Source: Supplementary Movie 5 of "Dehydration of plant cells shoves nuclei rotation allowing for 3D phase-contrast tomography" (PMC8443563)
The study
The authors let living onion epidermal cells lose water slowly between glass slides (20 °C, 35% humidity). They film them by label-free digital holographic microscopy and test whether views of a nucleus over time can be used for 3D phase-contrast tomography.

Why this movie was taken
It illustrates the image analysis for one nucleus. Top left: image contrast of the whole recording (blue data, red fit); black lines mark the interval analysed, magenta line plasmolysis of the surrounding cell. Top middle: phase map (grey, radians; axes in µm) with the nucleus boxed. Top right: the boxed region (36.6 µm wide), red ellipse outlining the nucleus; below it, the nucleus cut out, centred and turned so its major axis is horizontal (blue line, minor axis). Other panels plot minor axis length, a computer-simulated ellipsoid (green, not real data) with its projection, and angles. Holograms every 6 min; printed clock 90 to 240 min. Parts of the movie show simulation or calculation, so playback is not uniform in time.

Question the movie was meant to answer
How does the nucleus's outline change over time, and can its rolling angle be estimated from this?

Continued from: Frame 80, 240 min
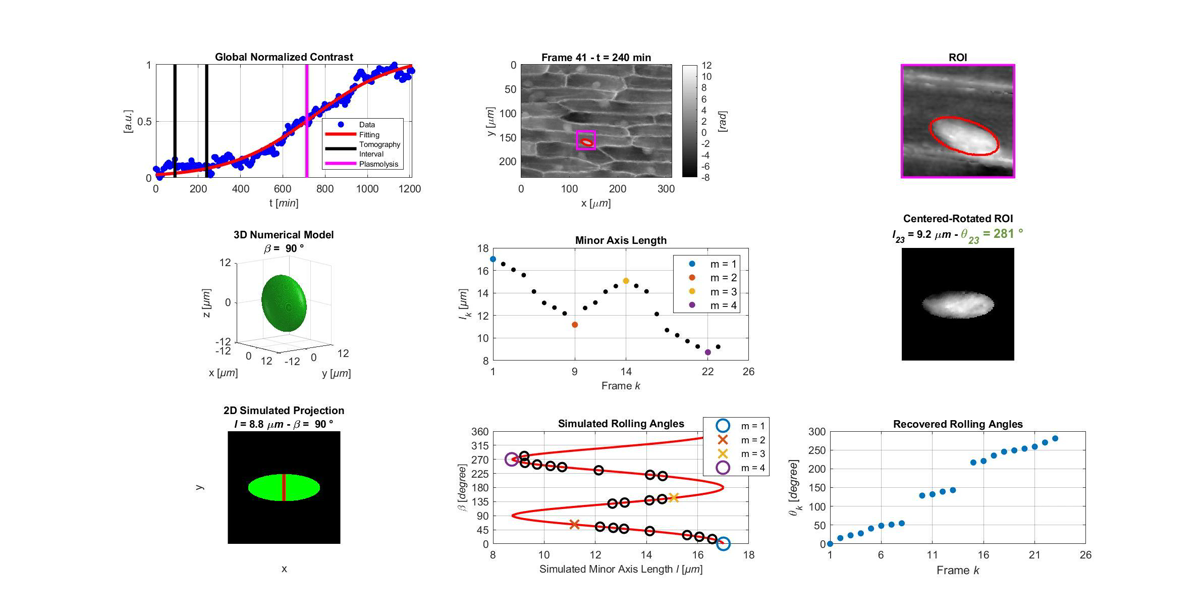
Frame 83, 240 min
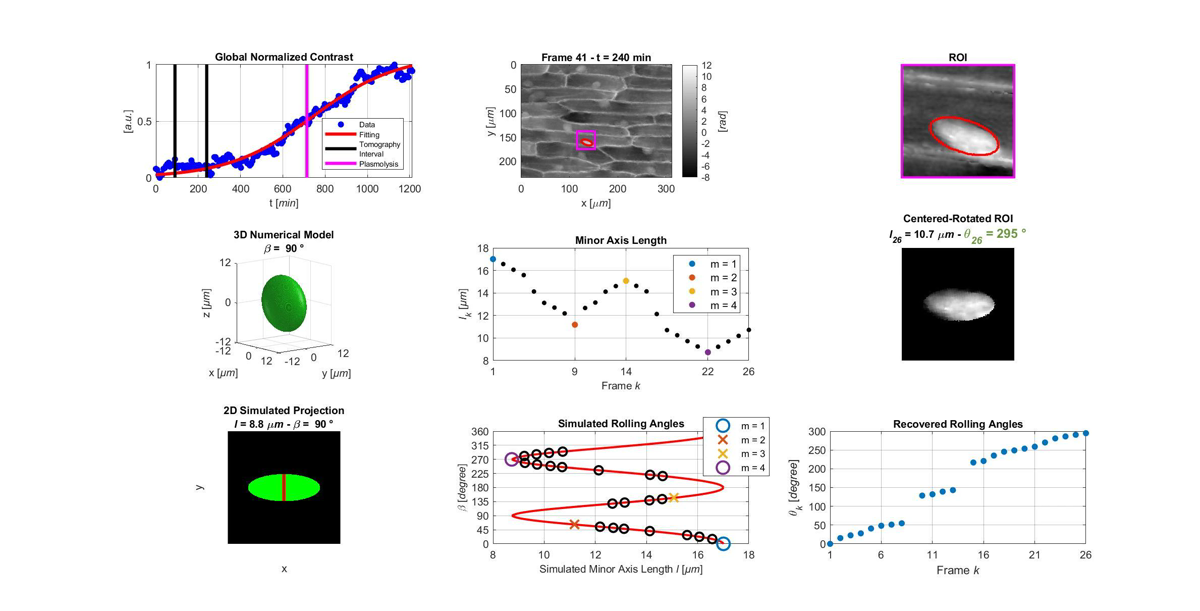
The living nucleus is not observed beyond 240 min; its last three views, from 228 to 240 min, are replayed and given angles of 286°, 291° and 295°. On this reading it rolls on past its edge at just under 1° per minute, about the pace of its approach at 192–210 min, as a steady cytoplasmic push might produce.

The nucleus also regains its widths, from 9.2 to 10.7 µm, in the same steps by which it lost them, and it shows nearly the same internal views at matching widths. Retracing its path would do this. Passing through the edge should instead have brought noticeably different views by about 25° beyond it, although still cytoplasm over the nucleus may add to the likeness.

Half of the assigned 295° falls in the two 74° jumps. If the nucleus rocked back at all three extremes, it would end near 65°, with the same outline. The outline therefore supports reversible turning early in drying, long before plasmolysis, but neither the assigned full path nor its motor.

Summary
A hydrated onion epidermal cell holds its nucleus in thin cytoplasm between a large vacuole and the wall. In other plant cells, actin and a nuclear-envelope-linked myosin move and shape nuclei (PMC3982112). Phase reports refractive index times thickness, so the protein-rich nucleus stands out without a label. At 90 min the nucleus was a broad oval, 17.0 µm wide and about 23 µm long. It narrowed to 11.2 µm by 138 min, widened to 15.1 µm at 168 min, narrowed to 8.7 µm at 216 min and regained 10.7 µm by 240 min. Its phase rose as it narrowed, from about 2.7 to 6.5 rad, while its summed phase stayed within about 10% of its mean. Its own length fell only slightly, to about 21–22 µm. A flattened nucleus rocking about its long axis explains this best, since steady water loss should not reverse, but a reversible squeeze is not excluded. The nucleus also drifted about 8 µm along the cell, then pivoted onto a side wall at 180–204 min. In the wider recording of the same field it had already lain narrow beside that wall until about 70 min, so it comes and goes. The protoplast stayed against the wall, long before plasmolysis near 700 min. Cytoplasmic forces probably turned it, but none was visible. After 240 min the movie shows only simulation and replayed views.

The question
The movie answers this partly. The first half is clear: the measured views from 90 to 240 min show the outline narrowing and widening twice, unequally. The fitted outline has a fixed length, so its constancy is not evidence by itself. A rolling angle can be calculated, but only by assuming a rigid ellipsoid and one direction of roll. The simulated curve gives most widths four possible angles. The final plot assigns 0° to 295°, yet it leaves 138 and 168 min without angles and needs 74° jumps across each. Rocking back fits the same outlines without jumps. The internal views favour it too: they stay alike and unmirrored across each extreme, and the 180 min view is not the mirror image of the 114 min view that the assigned angles require. No independent angle measurement tests the result.

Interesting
1. The nucleus kept a similar internal pattern across each extreme, then changed it abruptly between 180 and 186 min, where its assigned roll is only about 15°. It may have turned or tilted much more than its width shows, or its contents may have shifted. The break is secure, its cause is not. Labelled histone and nucleolar markers, imaged quickly in 3D, would separate these and reveal the roll direction.

2. The nucleus was narrowest beside the side wall, after pivoting about its end there, but hardly drifted or swung while widening at 222–240 min. A flat nucleus lying against the side wall would show its edge, yet it was also fairly narrow at 138 min while crosswise, so location is not the whole explanation. The observation is fairly secure, the mechanism speculative. Actin imaging with streaming tracers, plus latrunculin or a myosin inhibitor, would test it.

3. The nucleus reached unequal extremes (17.0 then 15.1 µm; 11.2 then 8.7 µm). It may have made incomplete turns, tilted, or been reversibly squeezed. Incomplete turns seem likeliest, with moderate confidence. Confocal stacks of its envelope would measure true thickness, and fully hydrated control cells would show whether drying matters.

